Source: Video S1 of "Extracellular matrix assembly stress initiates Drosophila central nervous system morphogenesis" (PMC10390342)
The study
The authors film living Drosophila embryos to find what forces reshape the ventral nerve cord (VNC) during the process called condensation, testing cells and the surrounding matrix.

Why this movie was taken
It is the basic description, as far as stated in unperturbed embryos. A "Movie 1" title card opens a compilation of seven parts, probably in this order. 1: lattice light-sheet, glial actin; lateral view top, ventral bottom. 2: the same views with particle image velocimetry (PIV, local speed and direction) at right. 3: confocal, glial actin green and nuclei magenta, PIV at right. 4: automatic glial tracks, magenta for the head half, white for the tail half. 5: stereomicroscope, VNC and GFP-trapped collagen IV (Col4α2). 6: the same pairing by confocal. 7: VNC green, hemocytes magenta. Whole-VNC intervals in the methods: light-sheet 5 min, confocal 10 min, stereomicroscope 2 min. Part 1 clock h:mm:ss, part 2 hh:mm:ss, part 7 hh:mm. Brightness in part 1 is normalised per time point. Scale not stated.

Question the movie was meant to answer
How do VNC shape and motion change over time and along its length, and how do collagen IV signal and hemocyte positions change over the same period?

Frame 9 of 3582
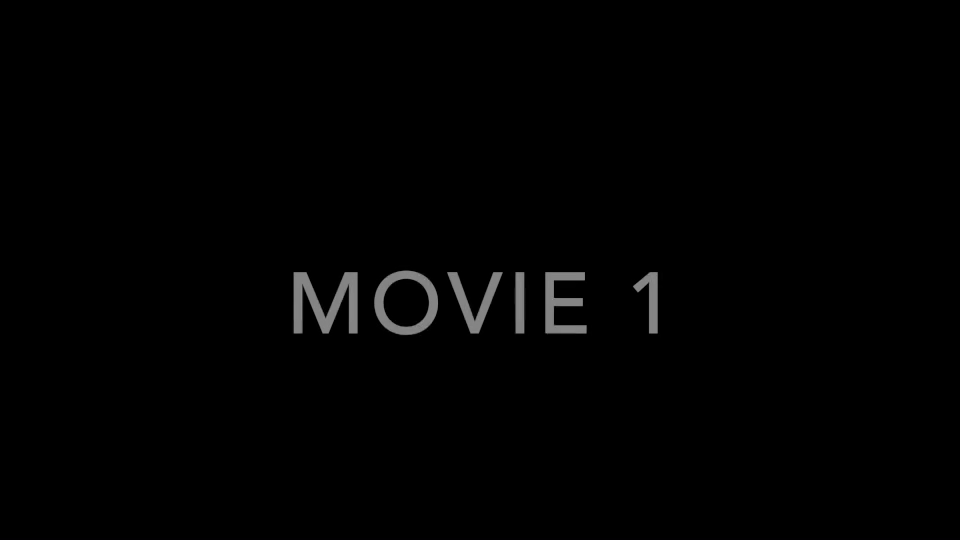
The Drosophila ventral nerve cord is the embryo's counterpart of a spinal cord: neurons whose axons run in a ladder of longitudinal tracts and commissures, with glia among them and a layer of surface glia wrapping the outside. A basement membrane containing collagen IV encloses it. From other work, the cord still reaches far into the tail once the germband has retracted, then shortens strongly along the head-tail axis late in embryogenesis, with its posterior end travelling furthest. Actomyosin contraction in glia and neurons could supply the pull, while the matrix could carry tension between cells and set how stiffly the tissue resists. Hemocytes, the embryonic macrophages, migrate along the cord, clear dying cells and secrete much of the collagen IV, so their dispersal and the cord's shortening are probably linked.

These recordings follow that system as it normally behaves: glial actin and nuclei should show whether shortening is steady or pulsed and whether head and tail halves move alike, and collagen IV and hemocytes should show whether matrix build-up accompanies it. No tissue is visible yet, only the title card, so the cord's starting length, its motion and the state of its matrix cannot be judged.

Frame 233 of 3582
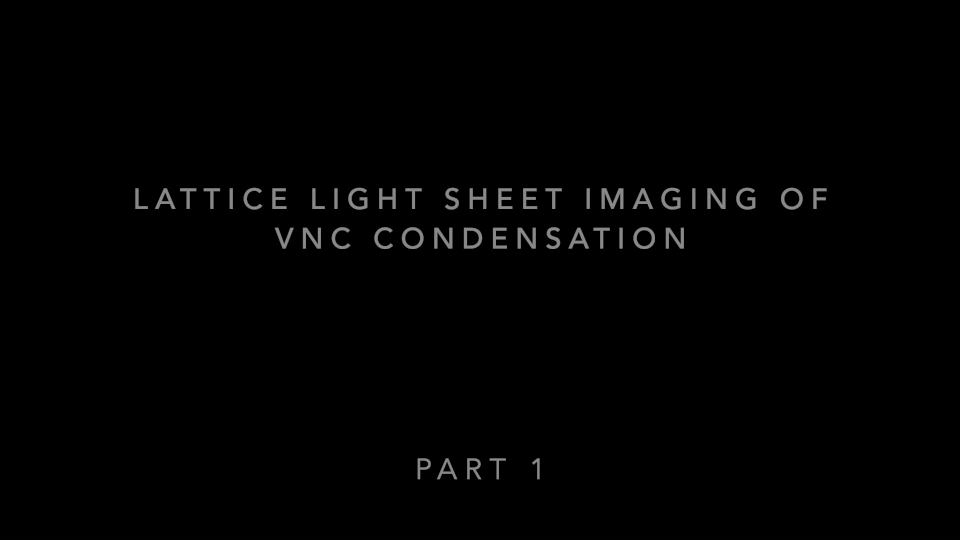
The nerve cord itself is still out of view: only the title for the first recording, light-sheet imaging of condensation, has appeared, so nothing yet supports or weakens the idea of a cord shortened by contractile cells within a matrix sheath. The coming recording follows actin in the glia, which reports where those cells lie and how they change shape, but actin alone does not show that myosin is pulling on it. Seeing the cord from the side and from below should help separate true shortening along the head-tail axis from bending or twisting of the embryo, and show whether the tissue thickens or narrows as it shortens. Because brightness is normalised at each time point, an apparent rise or fall in glial actin over time could not be read as a change in its amount.

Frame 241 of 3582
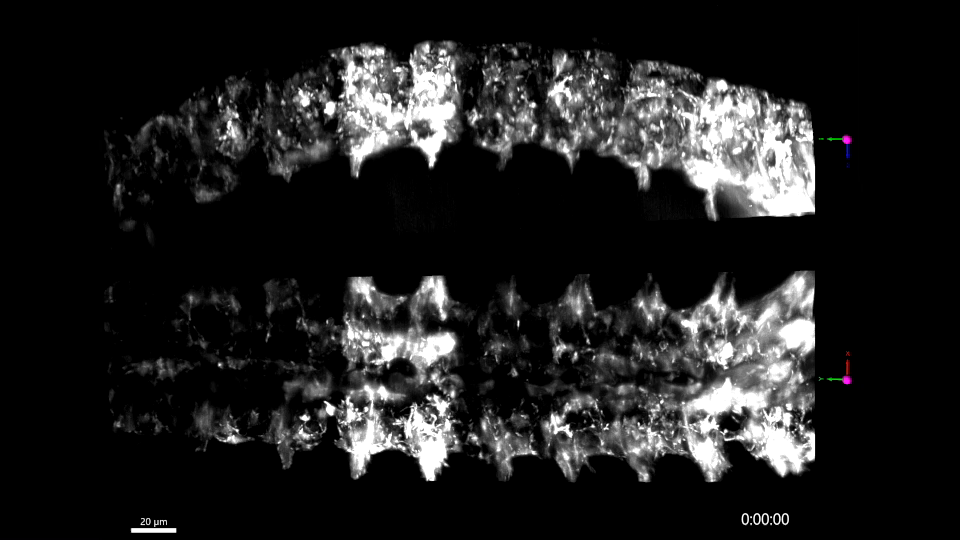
At time zero the glia already form a segmented scaffold along the cord. Their actin outlines a repeated set of cell clusters and processes, with paired extensions leaving both flanks about every 30 µm by the scale bar, probably glia wrapping the segmental nerve roots. The same extensions appear in side view on the concave face, which is probably dorsal, so they would run outward and upward toward the body wall. These roots tether the cord to the periphery and also mark segments, so later narrowing of their spacing would report local shortening.

The cord spans at least 315 µm in a gentle arch, but it is cut off at the field edge, so this is not its full starting length. Two segments look much brighter within straight-edged blocks, more likely from imaging or stitching than from extra actin there. With a single time point, no contraction can be claimed yet.

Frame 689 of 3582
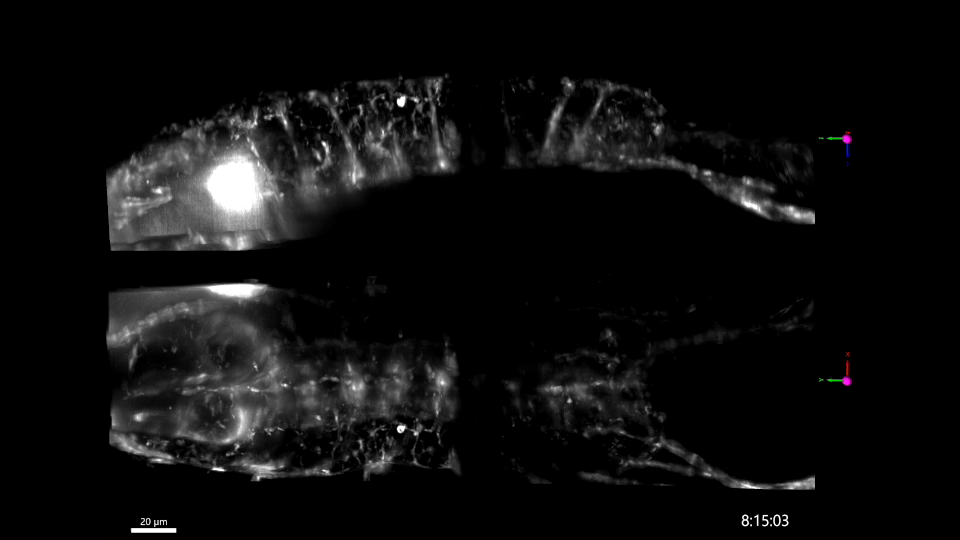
The nerve cord has condensed strongly: its tail end, beyond the field at the start, entered view before 2:30 and has moved toward the head, now leaving about 65 µm between it and the field edge. It advanced at least 35 µm by 2:30, only roughly 10 µm by 5:30, then about 20 µm by 8:15, which suggests a fast phase, a slow one and a moderately quicker one. At the head end the brain lobes come into view, and their rear edge shifts tailward by roughly 40 µm, mostly before 5:00, while the front glial columns of the cord barely move. The two ends therefore approach each other, which is shortening rather than whole-cord drift, although the brain may also be folding back over the cord. The lobes support the concave face being dorsal.

The nerves from the tail tip now trail backward in long strands, as expected if their distant ends stay put while the cord retreats. Actin-rich dorsoventral glial columns stand roughly 20 µm apart, consistent with segments being compacted, though these are not the roots measured earlier. Contractile glia and neurons are probably pulling, but this actin signal cannot show that. The dim tissue and blank mid-cord block more likely reflect normalisation and stitching than actin loss.

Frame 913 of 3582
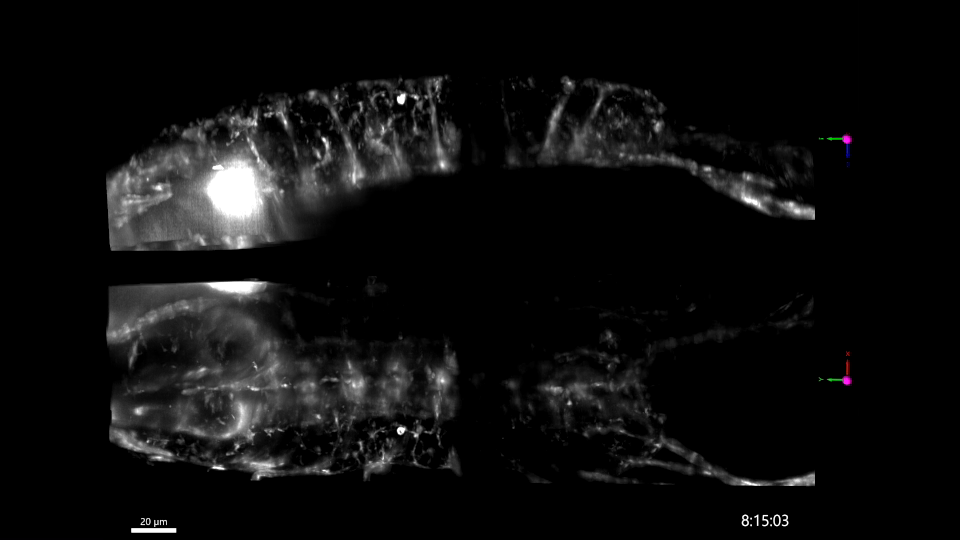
The cord has not moved on: the clock stays at 8:15:03 while the same volume is turned about its head-tail axis and back, so the turning is not tissue twisting and no further condensation can be read here.

The turn does clarify the anatomy. The dorsoventral glial columns line up along the cord with midline actin spots, also about 20 µm apart, in the ventral view. They are therefore probably the same structures seen end-on: from other work, glia lining segmental channels through the midline. Their regular spacing fits segments packed together without losing their order.

The nerves from the tail tip diverge toward both flanks while sloping dorsally, so resistance from attached nerves could act on both sides of the retreating end. The very bright patch sits at one flank beside the brain, outside the cord, and is probably non-glial expression. The mid-cord blank spans the whole depth at every angle, again favouring stitching over lost glia.

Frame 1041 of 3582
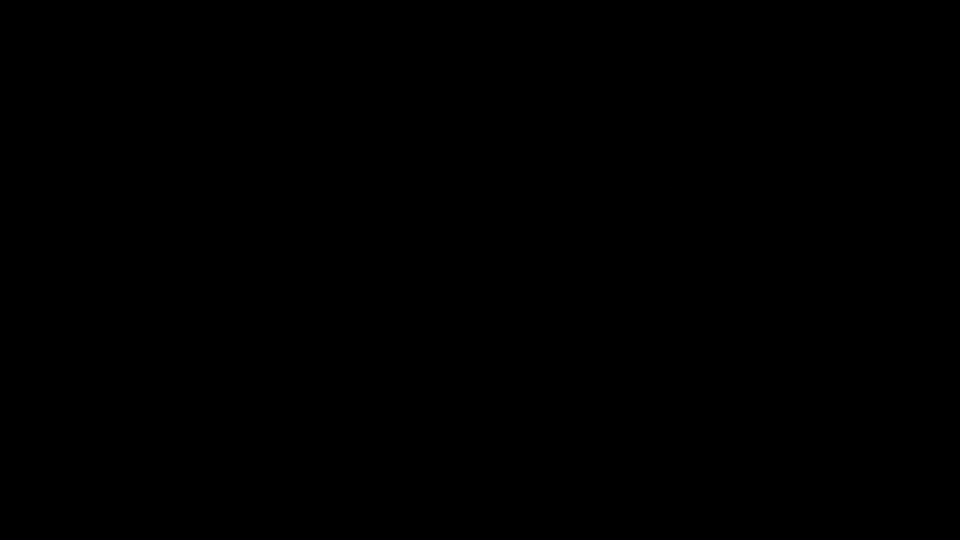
The nerve cord is out of view, since only the title for the second recording and then a blank field follow, so this interval adds no evidence about condensation. The new part should test the fast, slow, fast sequence suggested so far only by three positions of the tail end, because velocimetry will give the local speed and direction of the glia along the cord.

If every segment shortened equally, speed should rise smoothly from a still point toward each moving end. A steep local change would mark a stretch that is compacting, whereas uniform speed would mean tissue carried along by pulling elsewhere. Fast motion alone therefore does not show where contraction occurs, and flow does not tell active pulling by glia or neurons from passive recoil. Vectors near the mid-cord blank or block edges should be distrusted, since the method follows actin texture.

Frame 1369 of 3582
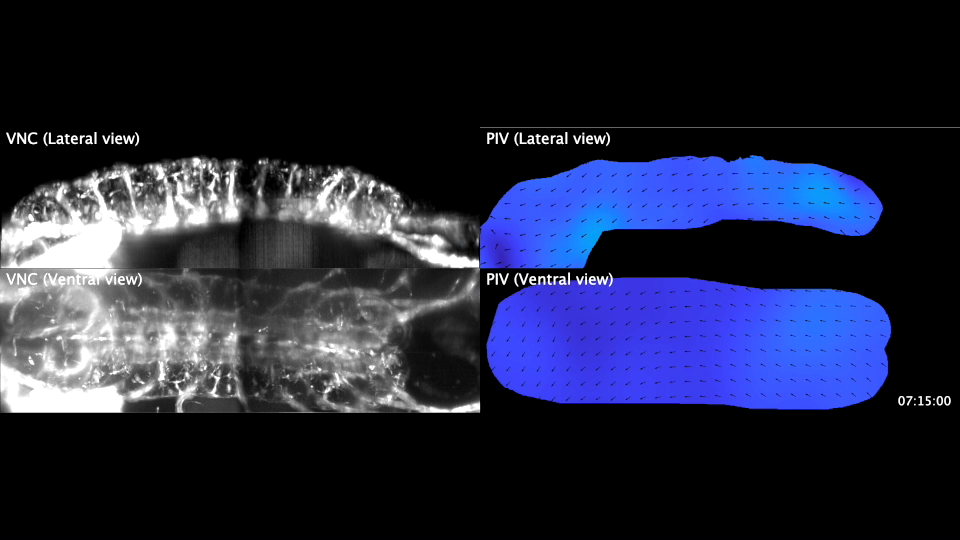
The tail half drives the early shortening. In the first half hour the cord mostly shifts sideways, probably as the embryo rolls. By 1:10 glial actin flows headward, slowly at the head and faster than about 17 µm per hour near the tail, and this lasts until about 2:45. Speed climbs most steeply in the posterior half to third, so segments there are probably compacting as well as being carried along. This is the same cord as before, but its clock here runs about 45 min ahead, so this fast phase is the one that had already brought the tail into view there by 2:30.

By 3:50 the flow has weakened and runs at nearly even speed, so whole-cord drift may contribute. At 4:50 the front two-thirds still creep headward while the tail third has no common direction. From about 5:50 to 6:20 the tail third points weakly tailward while the head end points headward, so the cord is, if anything, slightly drawn out. Drift alone would not do that; elastic recoil or resistance from the stretched nerves could, but the shift is at most about 2 µm and near the noise. Headward flow returns by 6:55, again quicker near the tail but only about 5 µm per hour at 7:15. This supports two phases separated by a pause, perhaps because tension came to balance matrix stiffness.

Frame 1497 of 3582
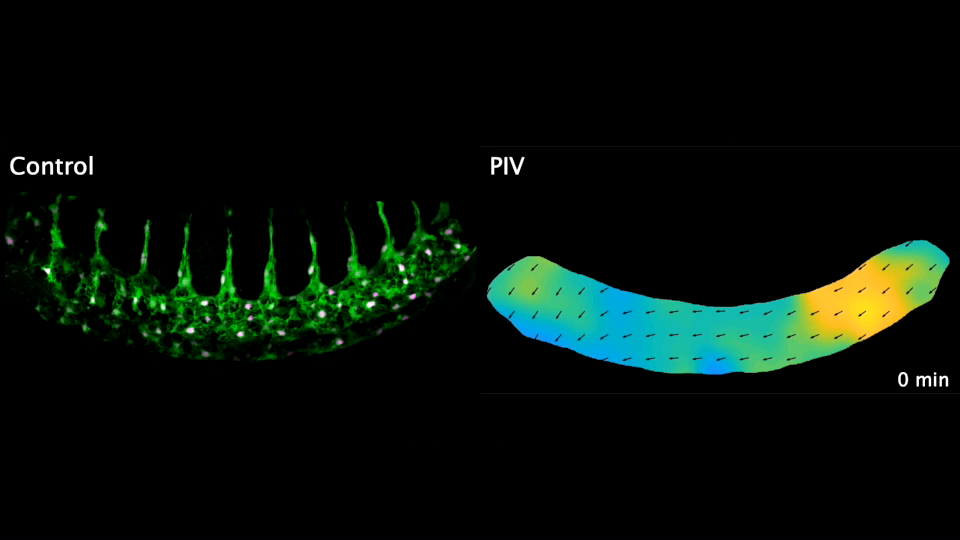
A second cord, imaged by confocal and labelled as a control, is already shortening at its own time zero. Its glia flow headward, most slowly in parts of the middle and anterior cord and fastest in the posterior quarter, where the vectors follow the cord's curve. Speed rises steeply just ahead of that fast stretch, so the segments there are probably compacting, which supports the pattern seen in the light-sheet cord. The tail-most tissue is slower than the peak, perhaps held back by its nerves, though velocimetry is less reliable at a mask edge. The head end also moves, off the cord's axis, so some drift or bending may be included.

Glial actin forms a mesh among scattered nuclei, and about ten evenly spaced processes rise dorsally, some with a nucleus near the base. These are probably glia wrapping the segmental nerves. They mark the segments, but their outer parts may be held by the body wall, so only spacing at their bases could report shortening of the cord. One time point cannot yet show phases.

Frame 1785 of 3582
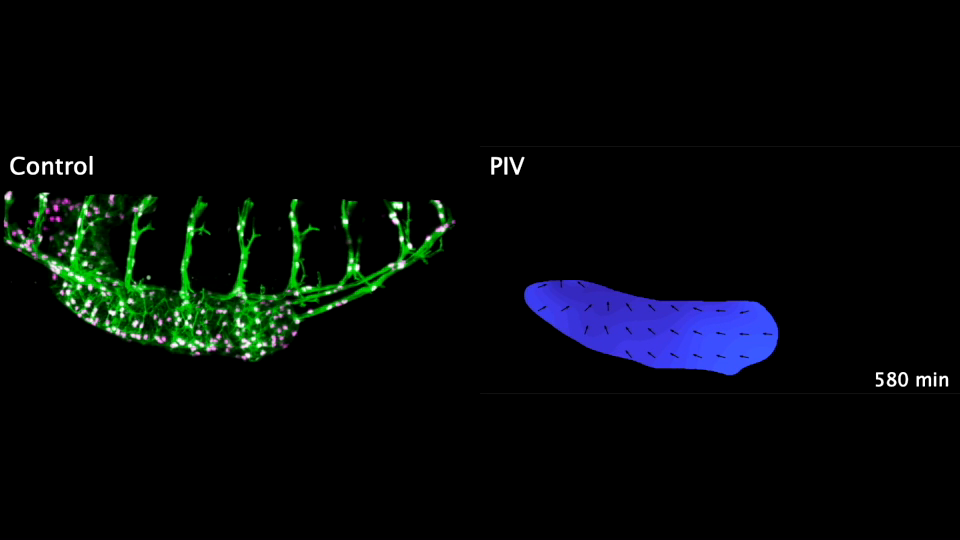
The cord shortens mostly through retreat of its tail half, and the outlined length falls by about 45% over 580 min. Just over half of the loss comes by 190 min. At 100 min glial flow is fast throughout the posterior half and nearly still at the head, with a steep mid-cord step where tissue is probably compacting. Between about 200 and 290 min shortening falls to roughly a quarter of its first rate, but it does not stop. A milder second phase follows. Tail glia quicken headward around 320–390 min, then at about 400–440 min the whole cord shifts ventrally with its head end moving fastest and tailward, so part of this is bodily movement. By 480 min the two ends flow toward a nearly still stretch between them. From 360 to 580 min head and tail close in by similar distances, unlike the first, tail-led phase.

The dorsal processes keep their spacing as the cord shortens, probably because they are held to the body wall. Beyond the retreating tail, nerves draw out into long glia-covered strands. Nuclei now lie along the processes, consistent with the outward migration of peripheral glia known from other work.

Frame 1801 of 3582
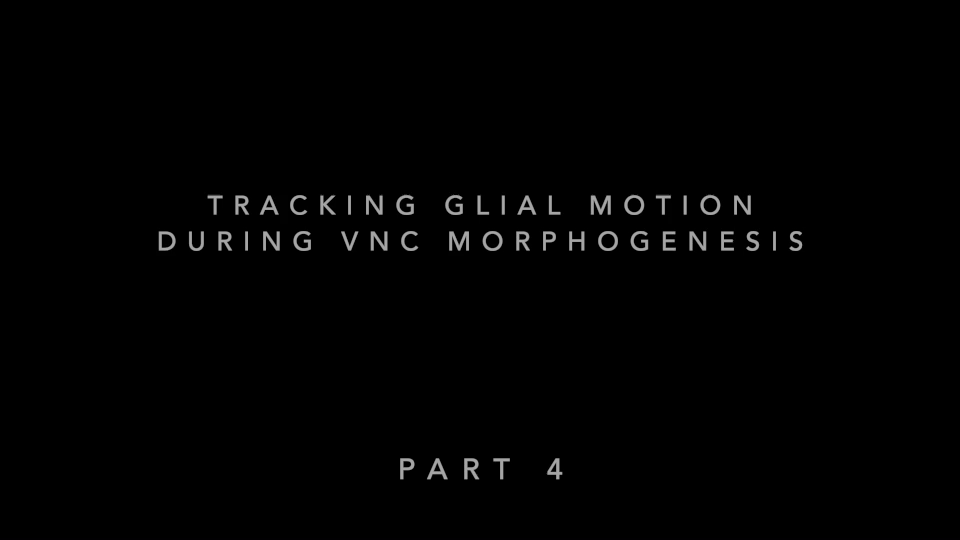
The cord is still shortening gently when the confocal recording ends. At 590 min the glia of the tail half flow headward, a little faster toward the tail, while those at the head end move slowly tailward and dorsally. This nearly repeats the pattern at 580 min, so the converging ends are not a one-frame fluctuation, although PIV smoothing and some bending could contribute. Nothing shows that condensation has finished.

Only the title for glial tracking follows, so there is no new tissue to judge. Velocimetry gave flow at fixed places, whereas tracks should follow individual glia as the tissue passes through those places. If glia are carried with the cord, neighbours should keep their order and draw closer together. If they migrate on their own, they should cross or leave the cord, as peripheral glia probably do along the nerves. Crowding could make automatic tracking swap cells, so shared trends will be more reliable than single paths.

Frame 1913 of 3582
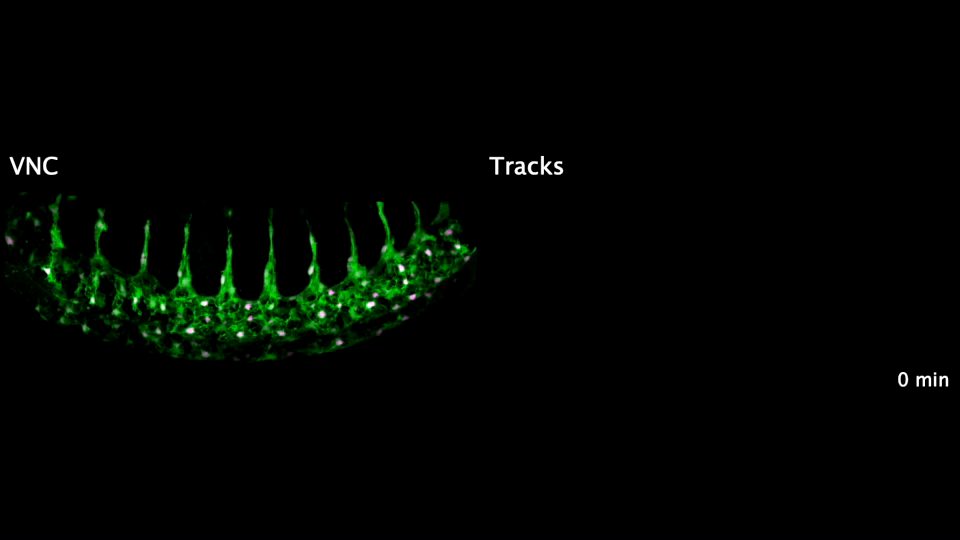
The cord is back at its uncondensed starting state, with its glia spread along the full arch, so these are the positions from which each track will begin. No tracks are drawn at 0 min, and no movement can be judged yet. The arch and its roughly ten dorsal processes closely match the earlier confocal cord, so this is probably the same recording, and agreement with its velocimetry would not be independent evidence.

Glial actin is densest in the dorsal part of the cord and sparser ventrally, where scattered nuclei lie near the outer edge. From other work, axon tracts lie dorsally and neuronal cell bodies ventrally, so the dark spaces in the mesh probably hold unlabelled neurons, with surface glia along the rim. A few nuclei already sit at the bases of the processes or within them. Their tracks may reflect migration along nerves, whereas those of glia inside the cord should better report its shortening.

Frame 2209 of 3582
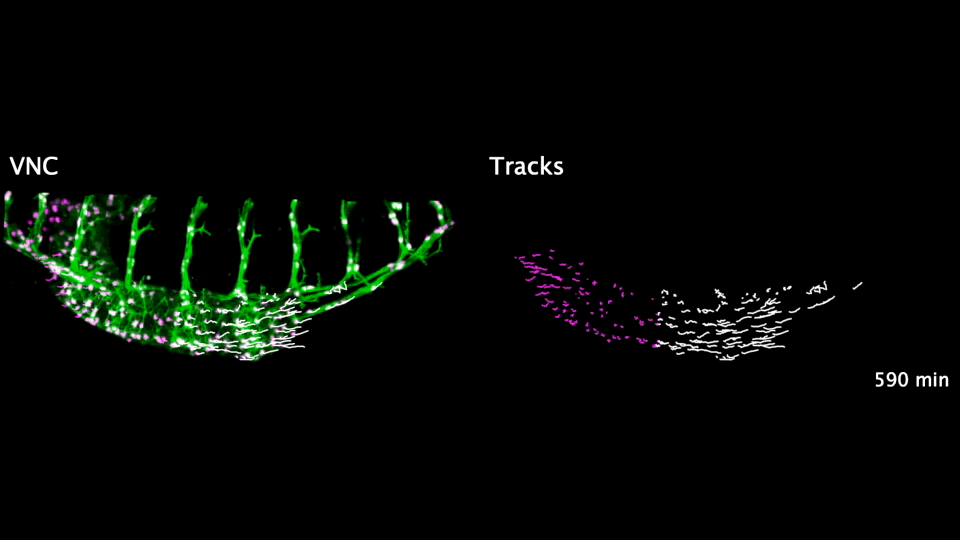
The glia are carried with the shortening tissue rather than mostly migrating on their own. Neighbouring tracks in the tail half run nearly parallel and rarely cross, and the nuclei end up packed closer together.

The tracks seem to show only recent movement. They are long and straight in the tail half at 100 and 190 min, short and wavy near 290 min, and straight again, lengthening toward the tail, at 370–410 min. This supports two phases around a pause, with the second milder. Head-half tracks stay shorter during the fast retreat, so tissue at the mid-cord border is probably compacting.

At 450–490 min this is reversed: glia nearest the head leave the longest tracks, smooth and parallel, as the front of the cord slides ventrally and tailward in the bodily movement already seen in its flow. Tail glia in the same interval share jagged kinks, so this is probably movement of the embryo or of the whole front of the cord, perhaps with muscle twitching, rather than separate migration. By 590 min motion is small, with mid-cord glia almost still and the two ends moving more. Nuclei now line the trailing nerves. The larger number of tracks probably reflects brighter nuclei, though glial division could contribute.

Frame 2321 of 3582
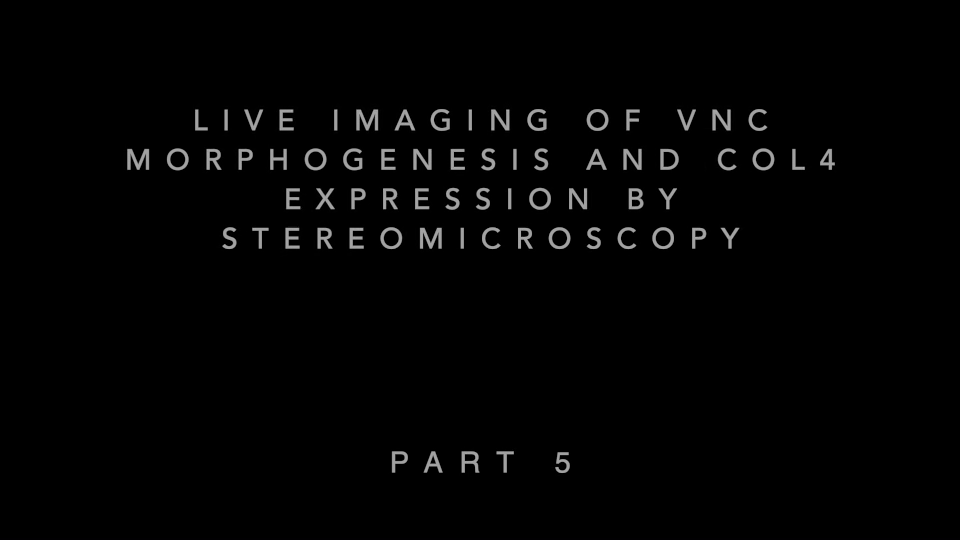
The cord is out of view, since tracking has ended and only the title for the fifth recording is shown, so nothing new can be said about condensation.

The subject now shifts from the cells to the matrix around them. Col4α2 is one of the two collagen IV chains in flies, and because the GFP is trapped in the protein itself, its signal reports collagen IV abundance rather than gene activity, despite the title's word "expression". From other work, hemocytes make most of it in the embryo and it assembles into the basement membranes of many organs. A stereomicroscope will therefore blend the cord's sheath with gut, muscle and collagen still inside hemocytes.

Timing is the useful test. Collagen that rises before or during the fast first phase could help transmit tension, whereas a rise near the pause would fit a stiffening sheath that resists shortening. Either would be only a correlation, and slow GFP maturation could delay the visible rise.

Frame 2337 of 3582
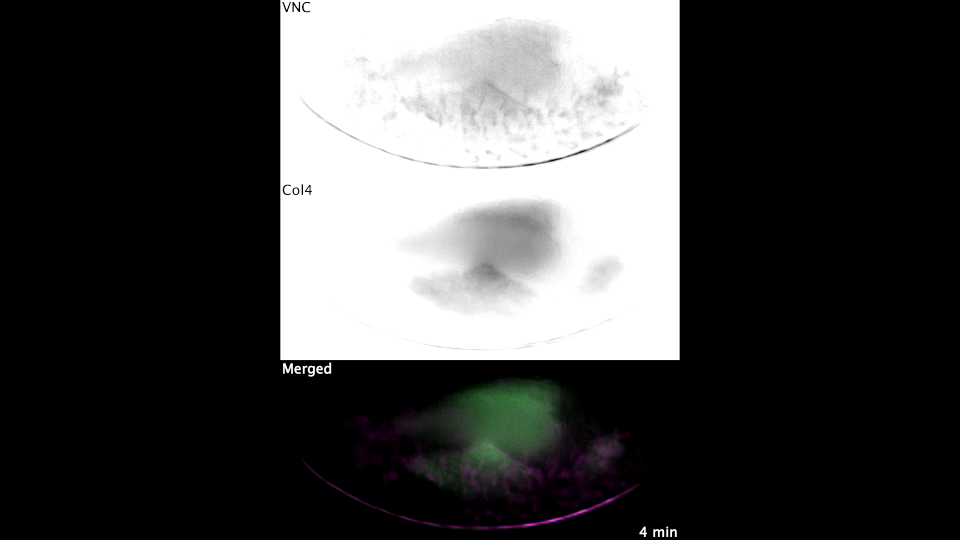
At 4 min, the embryo shows no distinct collagen IV layer along the cord. Most of the Col4α2 signal comes from a broad, smooth mass in the body's interior, with a lobe beneath it and a separate faint patch near one end. The VNC channel repeats the large mass weakly, so much of it is probably autofluorescent yolk within the forming midgut, and the bright line around the embryo is probably the vitelline membrane. The signal is therefore a poor measure of collagen IV until something rises above this background.

The VNC marker picks out streaks and patches on the ventral side, some roughly repeated along the body, but no continuous cord edge or tail tip. These could be cord or peripheral glia, or other labelled cells nearby. A low starting level would fit a matrix that builds up later, although blur or display scaling could hide a thin sheath. With only this time point, neither shortening nor collagen accumulation can be judged.

